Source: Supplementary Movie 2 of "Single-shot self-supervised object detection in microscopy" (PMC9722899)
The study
The authors develop LodeSTAR, a neural network trained without labels on a single image of one object, and test it on simulated and experimental microscopy images.

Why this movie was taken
It is one of the tests on experimental time-lapses. It shows mouse hematopoietic stem cells from a public Cell Tracking Challenge dataset (BF-C2DL-HSC, apparently brightfield); no genotype or treatment is given. The network was trained on one crop of one cell. There is one panel, with a label at the top naming the view. In "Detections" the cell image is in false colour (blue-green, not fluorescence) and red markers are positions returned by the software. In "Score map" colour gives the detection score (black low, yellow high, bar 0 to 0.2); its local maxima are candidate detections. The first frame is a Detections view and the last a Score map; when the view changes is not stated. The printed clock runs from 58.33 to 141.50 h, about 10 min per frame if evenly spaced. No scale bar is seen.

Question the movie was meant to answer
Where does the software place cells over the recording, and how do its markers and score compare with the cells visible?

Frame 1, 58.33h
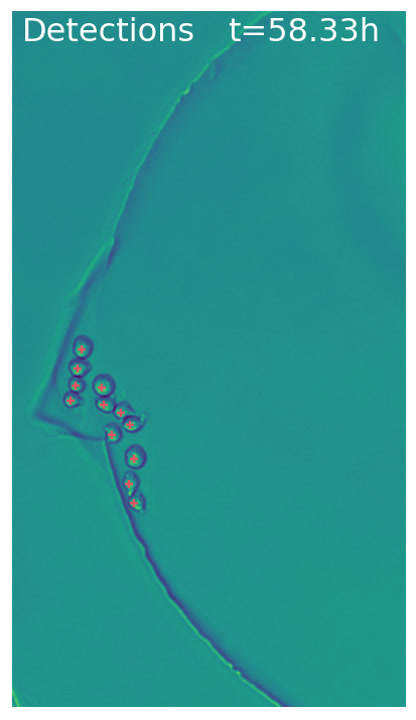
Mouse hematopoietic stem cells are blood-forming cells that, in the body, renew themselves and give rise to all blood lineages. In culture they are small, loosely adherent cells. From other work, cytokines in the medium usually draw them out of quiescence into repeated division, and many of the progeny become progenitors, so being a descendant here does not prove stemness. Because the cells are unlabelled, contrast comes from light refracted at the membrane and through the cytoplasm, which reports shape and position but not identity or cell-cycle stage.

At 58.33 h the population is small: I count twelve cells, gathered in and around a notch in the curved boundary, probably a culture-well wall, while the open floor is empty. Several touch in short chains, perhaps as recent relatives or because the wall confines them. Most are round, but a few are tapered or carry small protrusions, consistent with motile, polarised cells. The larger round cells may be closer to division and the smaller ones recently born, though one frame cannot show this.

Each visible cell carries one marker, including those in contact, and the wall carries none. The recording will test whether this holds as cells move, change shape and, if they proliferate, crowd together.

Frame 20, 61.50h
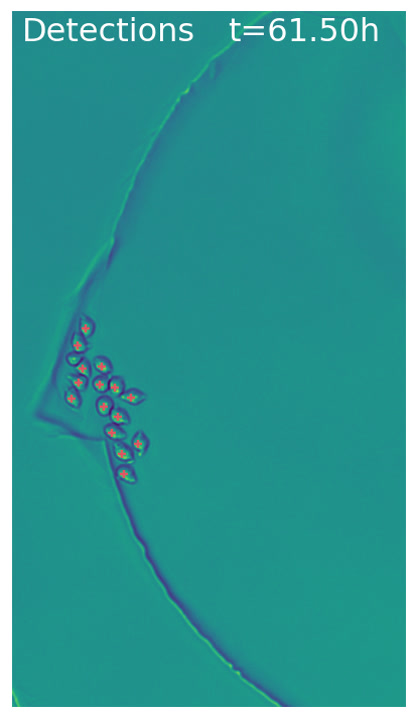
The stem-cell culture is proliferating: it grows from twelve cells to sixteen, and division explains the gain better than arrival, since no cell approaches across the open floor. The large round cell beside the wall chain is replaced by two smaller touching cells by 58.67 h. Between 59.33 and 59.83 h the wall chain lengthens from four cells to six as its two larger upper cells give way to smaller ones. The remaining large cell, near the notch corner, is caught in the act: at 59.50 h its outline is a figure of eight with a narrow waist, as expected late in cytokinesis, and ten minutes later two separate cells lie there. This supports the earlier guess that large round cells were close to mitosis. The clustering in time may reflect shared ancestry.

The count then holds at sixteen while many cells become tapered and rearrange, as expected if they regain cortical polarity and crawl after division. They still stay near the notch.

The markers follow these births, with one already in each half of the constricted cell. Once cells taper, a few go unmarked: one at 60.67 h, two at 61.17 h, and at 61.50 h one small cell squeezed between the wall and its neighbours, giving fifteen markers for sixteen cells.

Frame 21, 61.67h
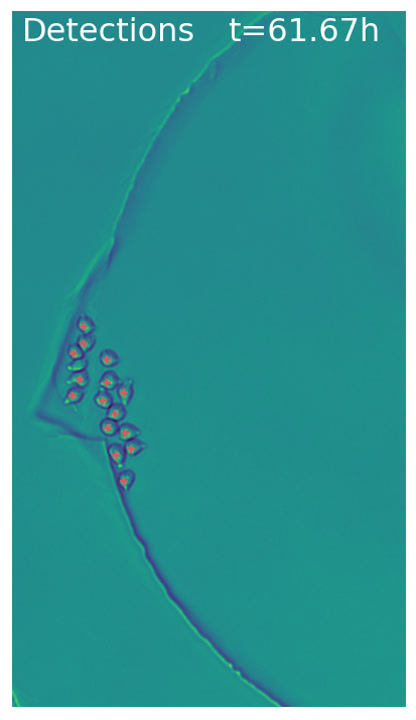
The stem-cell culture neither gains nor loses a cell in these ten minutes. The sixteen cells instead crawl, change shape and exchange contacts, with most moving by less than about one cell diameter. One cell leaves its neighbours at the upper edge of the loose group, while another moves against the cell beside the lower wall. The outermost tapered cell appears to turn its long axis from pointing away from the group to lying roughly parallel to the wall. Some cells carry narrow tips, and the cell near the notch corner is now rounder. Such rapid remodelling suggests actin-myosin activity and weak adhesion; the tips could be trailing uropods, but one interval cannot establish their polarity.

Fifteen markers remain for sixteen cells. The small wall-side cell missed before is probably now marked, while the cell just below it, flattened into a crescent between its neighbours, is not. The missed detection therefore seems to follow compression and shape rather than a particular cell.

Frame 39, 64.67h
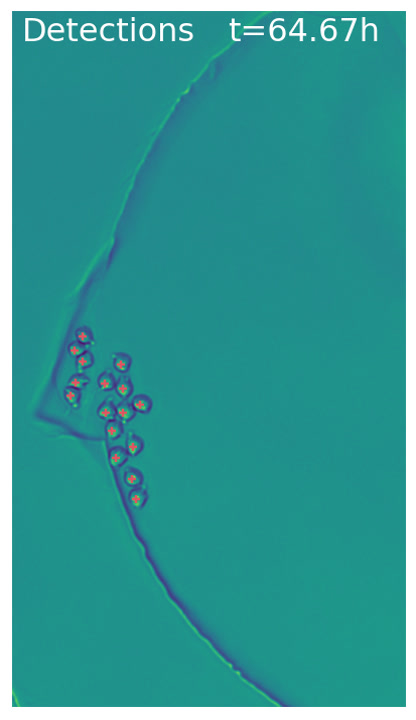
The stem-cell culture appears to be between divisions, crawling and rearranging without gaining cells. Sixteen cells persist throughout, with none rounding into a large pre-mitotic form or giving way to a pair. This fits the earlier births leaving many cells in interphase together, since cultured blood progenitors generally need many hours to grow and replicate DNA before dividing again.

The wall chain keeps six cells until 63.67 h. By 64.17 h it has five and the loose group eleven, so one cell has probably crawled across, and the chain then splits into three and two. The cell on the lower wall moves away early, stays apart for about two hours, then gains a neighbour by 64.67 h. Contacts are therefore transient, and adjacency alone is weak evidence of kinship. Short tips appear and vanish, consistent with repeated repolarisation.

The crescent-shaped cell is rounder and marked by 62.17 h, but brief misses recur until 63.50 h. At 62.50 h two cells lack markers, a tapered one low in the wall chain and an irregular, protruding one at the outer edge of the loose group. All sixteen are marked at 64.67 h. The misses pass from cell to cell, which supports a temporary, shape-related cause.

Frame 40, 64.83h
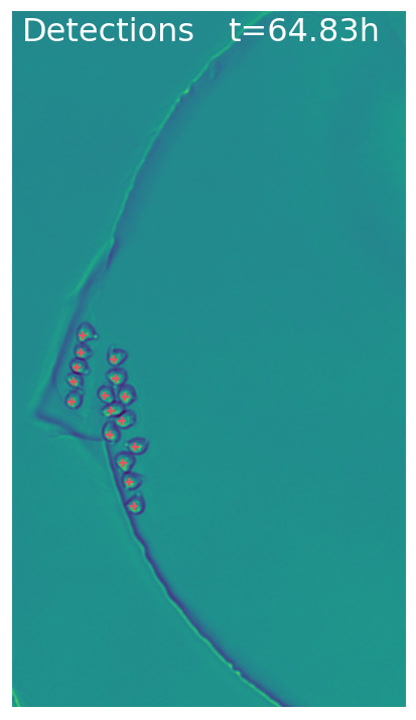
The sixteen stem cells keep crawling and trading contacts, with no birth, loss or large pre-mitotic rounding, which still fits interphase. The wall cells close the gap between their groups of three and two and line up nearly single file, while the loose group narrows as its outermost round cell appears to move inward. These gatherings probably combine random motility with confinement by the wall; attraction between cells is possible but untested. On the lower wall the second-lowest cell parts from the lowest and meets the cell above instead, so that contact was brief. A neighbouring cell's tip swings from pointing along the wall to pointing towards it, suggesting repolarisation within ten minutes.

One cell in the packed group lies flattened between its neighbours, probably deformed by contact because its cortex is soft. It keeps its marker, as do all sixteen, so flattening alone does not explain the earlier miss; closeness to neighbours or exact shape may also matter.

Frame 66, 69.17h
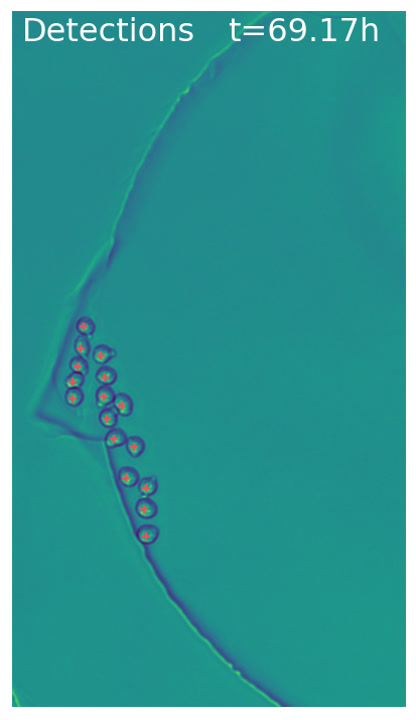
The sixteen stem cells remain in a crawling phase, with no birth or loss. Births were last seen by 60.00 h, so about nine hours now separate this population from them. That fits cells growing and replicating DNA, though their outlines cannot show the cell-cycle phase.

The wall chain keeps five cells while the eleven others loosen from a packed cluster into a staggered string along the lower wall. This spread is not steady migration: the leading position moves down the wall, retreats by 67.00 h, then advances again. Three cells briefly line up away from the wall around 67.67 h before separating, which favours repeated repolarisation and transient contacts guided by the wall.

The fourth wall cell becomes irregular and lobed at 66.33 h and loses its marker. By 67.00 h a tapered, marked cell occupies its place, and later a rounder one, so temporary protrusion or blebbing is likelier than death. All sixteen are marked again at 69.17 h, supporting shape-dependent misses.

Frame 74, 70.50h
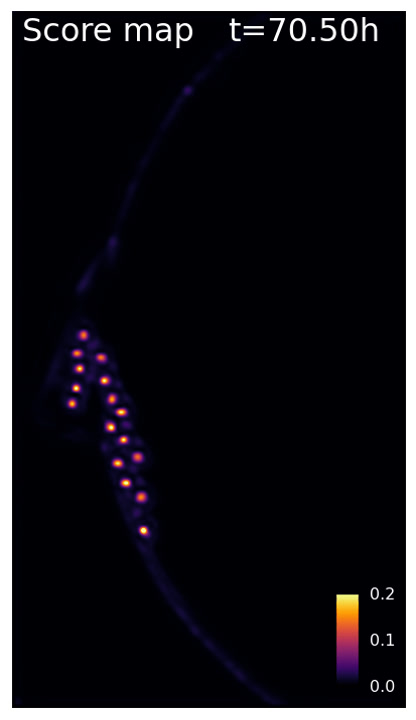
The sixteen stem cells still crawl and exchange neighbours without a visible birth or death. The eleven cells outside the five-cell wall chain first draw together, so that by 69.67 h most form a nearly continuous file along the lower wall. By 70.00 h this file is breaking up, and at 70.50 h the cells are staggered again. The lowest cell changes position little, so this is reshuffling within the string rather than advance. It fits weak adhesion and wall-guided motility. The second cell in the wall chain appears small and irregular at 69.83 h but fuller by 70.00 h, probably because its neighbours squeezed it briefly.

The view then fades into the score map, so the darkening is not a cell response. Sixteen separate peaks match five wall cells plus eleven others, while the wall scores only faintly, with one small spot far above the cells. Peak height reports the network's response, perhaps influenced by shape and neighbours; it does not measure viability or stemness, and cell outlines can no longer be read.

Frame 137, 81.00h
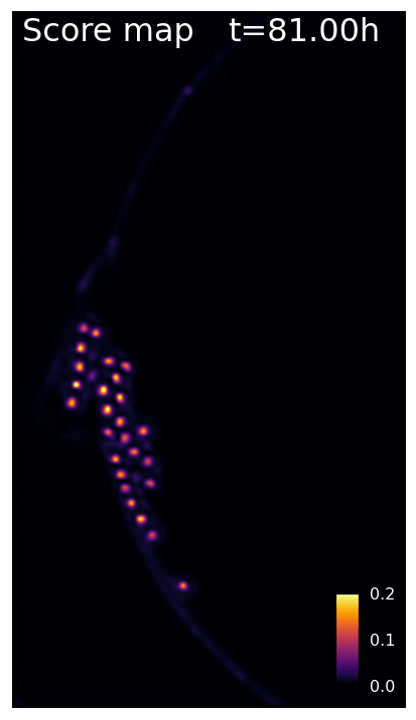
The stem-cell culture has entered a new round of division, ending the long crawling phase. The score map still resolves sixteen peaks at 72.33 h, then about 17 at 74.00 h, 20 at 77.50 h and 26 by 81.00 h. Division is the likeliest source, because peaks appear among existing ones and none approaches across the open floor. Close, weaker pairs, such as one beside the lower wall by 77.50 h and another at the top of the wall chain by 81.00 h, fit small newborn daughters, though cleavage cannot be seen here.

The pause since the 60.00 h births, roughly 13 hours, supports the interphase interpretation. Births now spread over at least seven hours, so the cycles are only loosely aligned.

The growing population thickens the lower-wall string into several files, probably by filling space beside the wall. The leading cell, if the same one throughout, crawls ahead and is isolated by 81.00 h. Faint spots between peaks remain ambiguous, so the count is approximate.

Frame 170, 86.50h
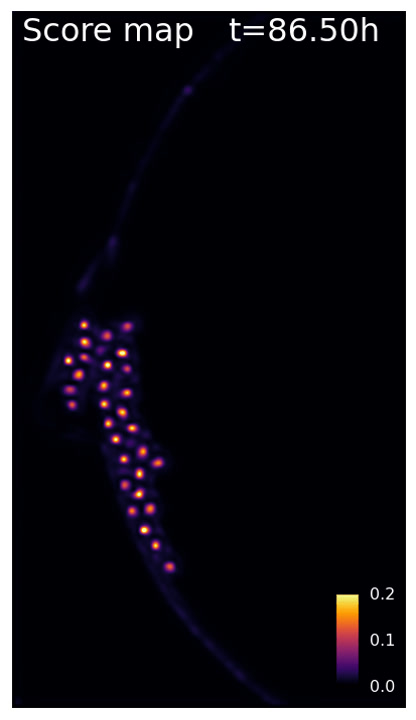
The stem-cell culture is probably finishing its second visible division round. Score-map peaks rise from 26 at 81.00 h to about 29 by 82.00 h, hold there through 84.67 h, then reach about 30 by 85.67 h and 86.50 h. That nears the 32 expected if all sixteen cells divided once, although one or two could be late, lost or poorly detected, and lineages were not traced. The best late birth candidate lies in the wall chain: between 84.67 h and 85.67 h one strong peak is replaced by two weaker neighbours, as expected if a round cell gave rise to two small daughters.

The other cells keep reshuffling. The isolated leading position rejoins the string by 82.83 h, advances by 84.67 h and retreats by 85.67 h, so the earlier advance was not sustained. By 84.67 h the cells mostly form two files along the lower wall, while others fill the space toward the notch corner, consistent with motility confined by wall and neighbours. Faint spots between files still limit the count.

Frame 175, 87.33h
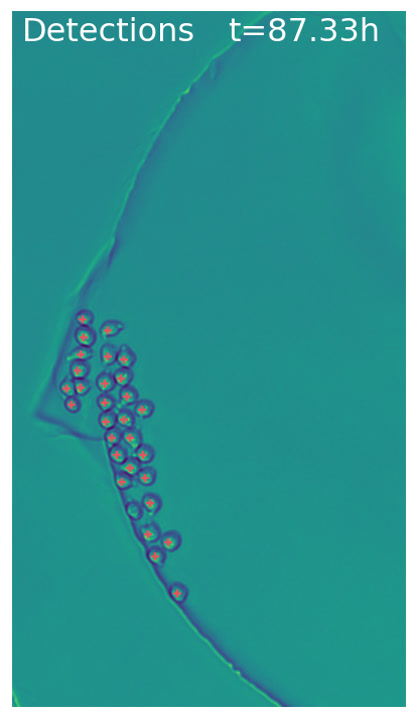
The stem-cell population is crawling again after its second division round, and with cell outlines visible once more, the score-map count can be checked. I count thirty cells, seven along the wall beside the notch and twenty-three in and below the loose group. This matches the thirty peaks at 86.50 h, so the faint spots between peaks were not extra cells. No birth is evident, and no cell stands out as a large pre-mitotic sphere, although the second wall cell is larger than most and may be a late divider.

The leading cell moves down the lower wall and is isolated again by 87.33 h. The tip on the uppermost loose cell swings away from the notch wall between 87.00 and 87.33 h, consistent with rapid repolarisation.

Twenty-nine cells carry markers. The exception, a small oval wall-side cell, probably had one at 87.17 h, so it may have deformed or shifted focus; early death cannot be excluded.

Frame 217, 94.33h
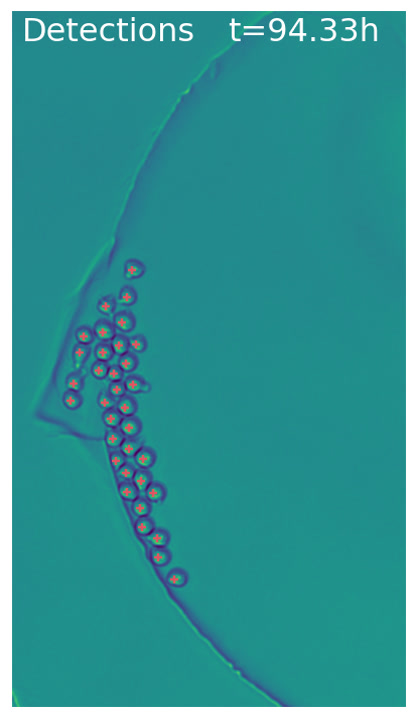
The stem-cell culture completes its second division round and begins a third. I count 31 cells at 88.50 h, 32 from 90.83 to 93.17 h and 34 by 94.33 h. Thirty-two matches one division by each of the sixteen earlier cells, though lineages were not traced. The first extra cell appears as the notch-wall chain grows from seven to about eight, where its large second cell gives way to two smaller ones, so it was probably the late divider. Just below the notch corner a cell is elongated at 93.50 h, and two small touching cells, each with a marker, occupy its place by 93.67 h, as expected of a dividing cell. The other late gain, by 93.83 h, seems to lie in the upper group, where several small cells sit close together.

The group also spreads upward past its former top, while the lowest cell retreats slightly. Only about four cells remain along the notch wall, and one trails a long process toward the next, probably a uropod or stretched contact.

An irregular wall-chain cell lacks a marker at 92.00 h, but all 34 are marked at 94.33 h. With no net loss, the earlier unmarked oval cell was probably not dying.

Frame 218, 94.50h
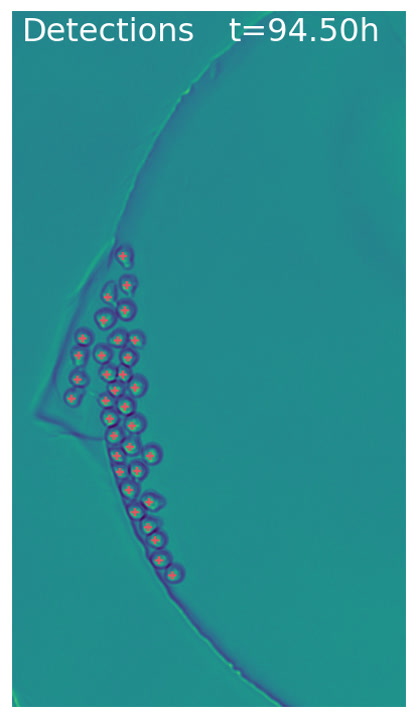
The stem cells spend these ten minutes crawling and reshaping, with no birth or loss: I count 34 before and after, so the suspected third division round gains no further support yet.

The five uppermost cells shift upward together by roughly half a cell diameter, opening a gap below them, and the topmost moves closer to the wall. This could be shared direction, or cells easing out of a crowded patch. The lowest cell instead touches its neighbour again.

Protrusions turn over just as quickly. The notch-wall cell with the long process shortens it as the cell below moves up, while the lowest cell of that chain becomes tapered. In the packed group, a cell with a side bulge becomes round, and farther down an outer cell turns pointed away from the wall. Actomyosin contraction and repolarisation probably explain these changes; rounding before mitosis is possible for the first, but needs later daughters.

All 34 cells keep markers despite these changes.

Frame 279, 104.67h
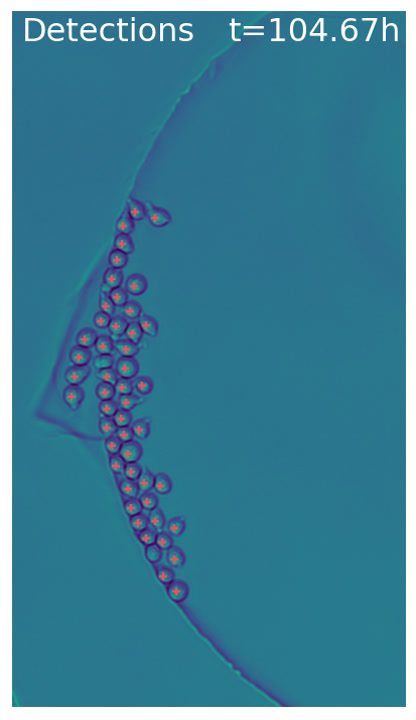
The stem-cell culture is now clearly in a third division round, supporting the earlier suspicion. The count rises slowly from 34 to about 37 by 99.67 h, then faster, to about 42 by 101.33 h and 50 by 104.67 h. Division explains this best, since no cells arrive across the open floor and new small cells appear within the packed groups. The roughly 20 to 25 h between the main waves probably reflects growth and DNA replication. Births are still loosely synchronised, and several large round cells may divide next, while the four notch-wall cells show no net gain.

Before the fast births, the upper cells make an excursion. They crawl up the wall past the notch's upper edge, and at 96.67 h four sit together beyond a clear gap. Others then close up behind, leaving one leader about three cell diameters ahead at 98.50 h; it is back among its neighbours by 99.67 h. Such a trip needs active motility, because crowding alone would not open gaps or bring cells back. The upper end fluctuates afterwards, while daughters fill spaces until the cells form a continuous, several-file band along the wall.

Two cells lack markers at 104.67 h: a squared-off one wedged among neighbours and one against the lower wall. Crowding probably causes both misses, though their viability cannot be judged.

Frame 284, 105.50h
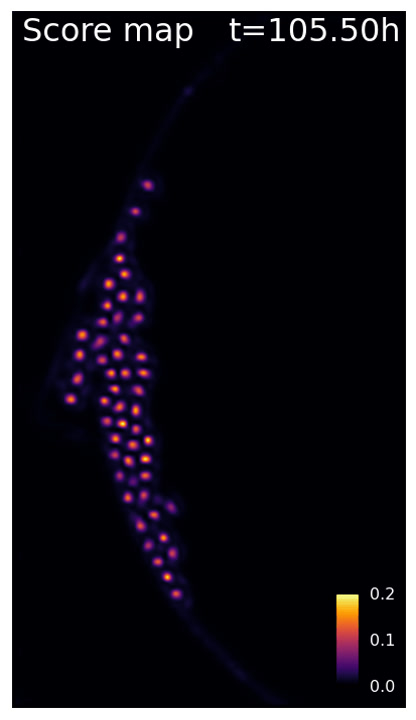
The third division round continues in the stem-cell culture, and two large round cells flagged as likely to divide appear to have done so. Beside the lower wall, just below the notch corner, one is replaced by two touching smaller cells at 104.83 h, with a marker on each. Another in the packed group stays large until 105.00 h, then probably gives two neighbours by 105.17 h. At 105.50 h the score map shows about 51 clear peaks plus two faint ones, consistent with one or two net births since 50; the notch wall still holds four.

The unmarked, squared-off cell was marked again by 104.83 h, so its miss was temporary and does not suggest death.

The outermost upper cell crawls upward and toward the wall by more than one diameter in 50 minutes, taking the leading position, while the lower end barely moves. Several outlying cells draw into the band, probably through continued repolarisation and contact with neighbours.

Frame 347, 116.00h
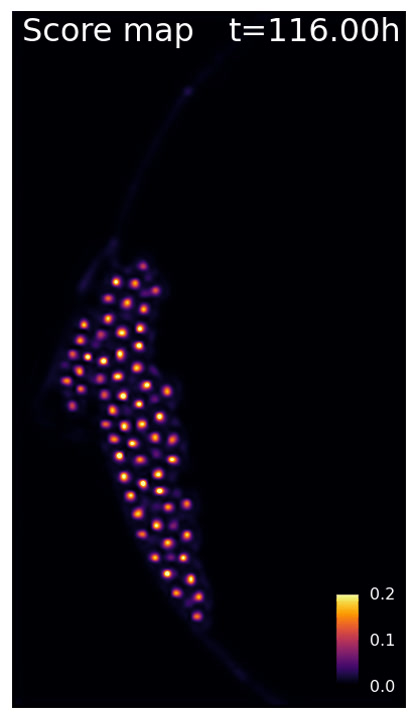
The stem-cell population is probably finishing its third division round and settling into another growth phase. Score-map peaks rise from about 51–53 to about 55 by 107.33 h and 59 by 110 h, then only slowly to about 62 at 116.00 h. That nears the 64 expected if each of 32 cells divided once, though late births or missed cells remain possible. The notch-wall cells, which had lagged, now contribute: four peaks become seven weaker, closer ones by 107.33 h, mostly daughters by their spacing. They hold at seven until 114.33 h; the eighth may be a neighbour moving in.

The two outlying upper cells do not sustain their advance, and that end lies below the notch's upper edge by 107.33 h. The lower end creeps about one diameter down the wall while the band widens, consistent with crowding plus back-and-forth crawling. Single cells stand a diameter or two out from the open side, as at 110.33 and 111.67 h, and soon rejoin, so they can enter the open floor but do not stay there. Many peaks look strong at 116.00 h, but overall peak brightness rises and falls within half an hour, so this moment is no evidence that the cells have enlarged.

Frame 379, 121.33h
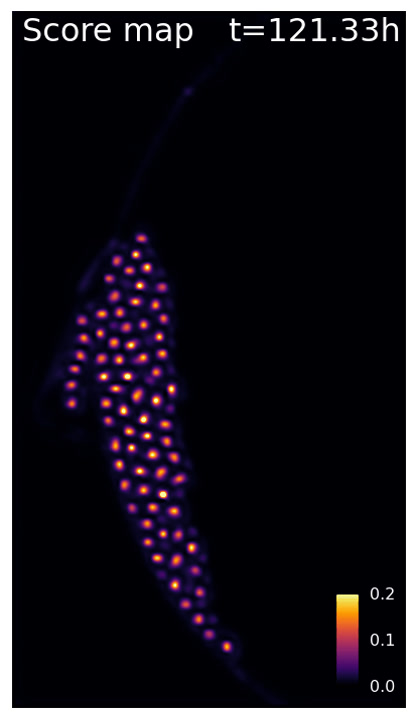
The stem-cell culture has probably begun a fourth division round. Score-map peaks increase from about 62 to about 73, passing the 64 expected after three complete rounds at about 118 h, so some cells have likely divided again while any late third-round births finish. With the previous wave centred near 101–107 h, this fits the earlier spacing of roughly 20 h. A few elongated peaks, such as one inside the band at 121.33 h, could be dividing or tightly paired cells, but cleavage cannot be seen.

The added cells fill the indentations along the open side and lengthen the band. Its upper end regains the notch's upper edge by 119.50 h, while the lowest cell hardly advances until then and afterwards moves down the wall, probably by crawling as well as crowding. The notch-wall group falls from eight cells to a single file of six by 119.50 h; its missing members probably joined the adjacent band rather than died.

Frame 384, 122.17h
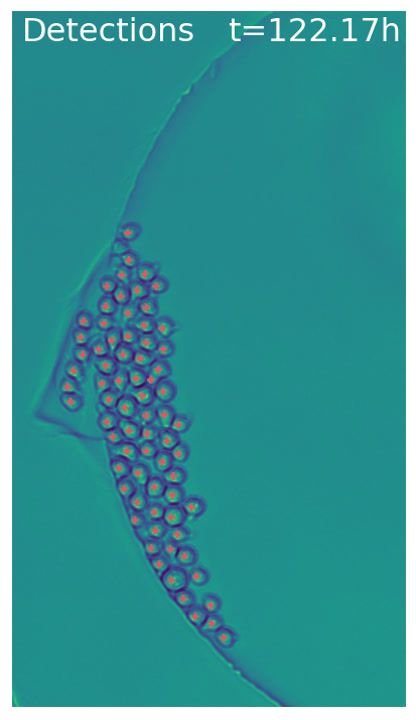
The stem-cell culture is crawling and repacking within its fourth division round, with no clear net gain. With outlines back, I count about 73 markers against about 73 score peaks at 121.33 h, so the earlier rise was mostly real cells. Cell size varies widely. A large round cell near the lower wall, visible since 121.83 h, could be rounding up for mitosis, though size alone does not show this, and smaller cells nearby could be recent daughters, which fits loosely aligned cycles.

The uppermost cell crawls up the wall just past the notch's upper edge, while the lowest retreats slightly and gathers with its neighbours. On the open side, one cell protruding from the band shifts upward between 121.83 and 122.17 h. Members keep round outlines even where packed, as expected of weakly adherent cells.

Two detections remain doubtful. A new marker in a narrow space inside the band may be a squeezed or newborn cell or a false hit. A small irregular body below the topmost cell has none at 122.17 h, but a marked cell held that place at 121.83 h, so brief deformation is likelier than death.

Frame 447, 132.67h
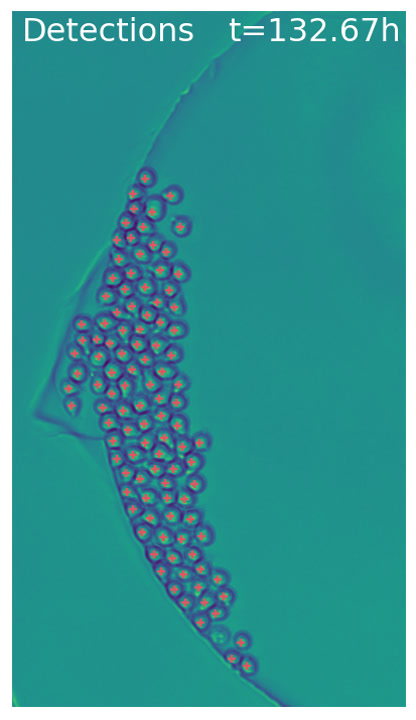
The stem-cell culture goes through most of its fourth division round, rising from about 73 markers to roughly 108, toward the 128 expected if every third-round cell divides without loss. Division explains the gain: no cells arrive from open floor, and smaller, closely spaced cells accumulate throughout the band. A conspicuously large cell near the notch corner at 125.67 h gives way to two smaller touching cells by 125.83 h.

The growing band lengthens at both ends. Its upper end climbs nearly three cell diameters in small steps through the interval. The lower end falls back by more than one diameter around 126 h, then advances two to three. Gaps inside the band at 124.00 and 129.17 h soon close, as expected of motile, weakly attached cells.

The large round cell near the lower wall does not divide. It stays large for more than three hours, becomes irregular and elongated between 124.83 and 125.50 h, and is a granular body by 125.67 h. This body becomes smaller and paler, and it lies between living neighbours beside the lower wall through 132.67 h without regaining a smooth bright edge or extending tips. Death is therefore likely, perhaps after a failed mitosis. The software still marks the body in many frames, so a marker does not guarantee a living cell.

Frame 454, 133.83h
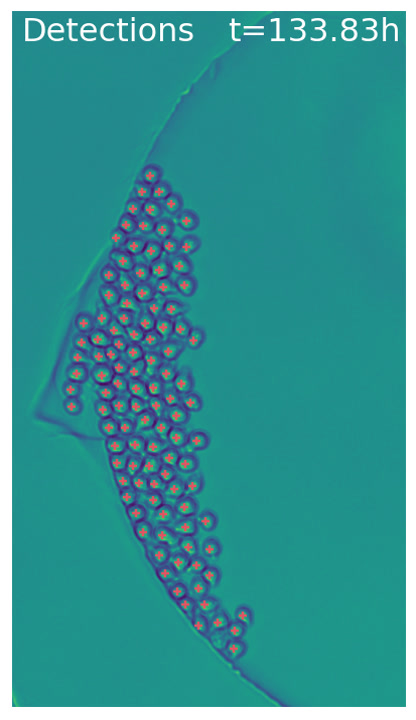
The stem-cell culture is still in the later part of its fourth division round. It gains few cells in 70 minutes, from roughly 108 markers to about 111, a difference close to the counting uncertainty. The best candidate for a birth is the conspicuously large cell near the upper end. By 132.83 h smaller neighbours occupy its place, though no cleavage is visible.

Crawling changes the band more than growth does. The uppermost cell advances and then falls back, the lower tip retreats by about one diameter, and two outlying upper cells are drawn into the band. Cells on the open side briefly taper around 133.50–133.67 h, and the lowest of the six notch-wall cells loses its tip and rounds up, consistent with continued repolarisation.

The granular body near the lower tip stays close to the wall while living cells shuffle around it. It is unmarked at 132.67 and 133.83 h but carries a marker in between, for example at 133.00 and 133.33 h. What sets it apart from the earlier brief misses is therefore its lasting granular look, without a smooth bright edge or active crawling, which strengthens the case that it is dead.

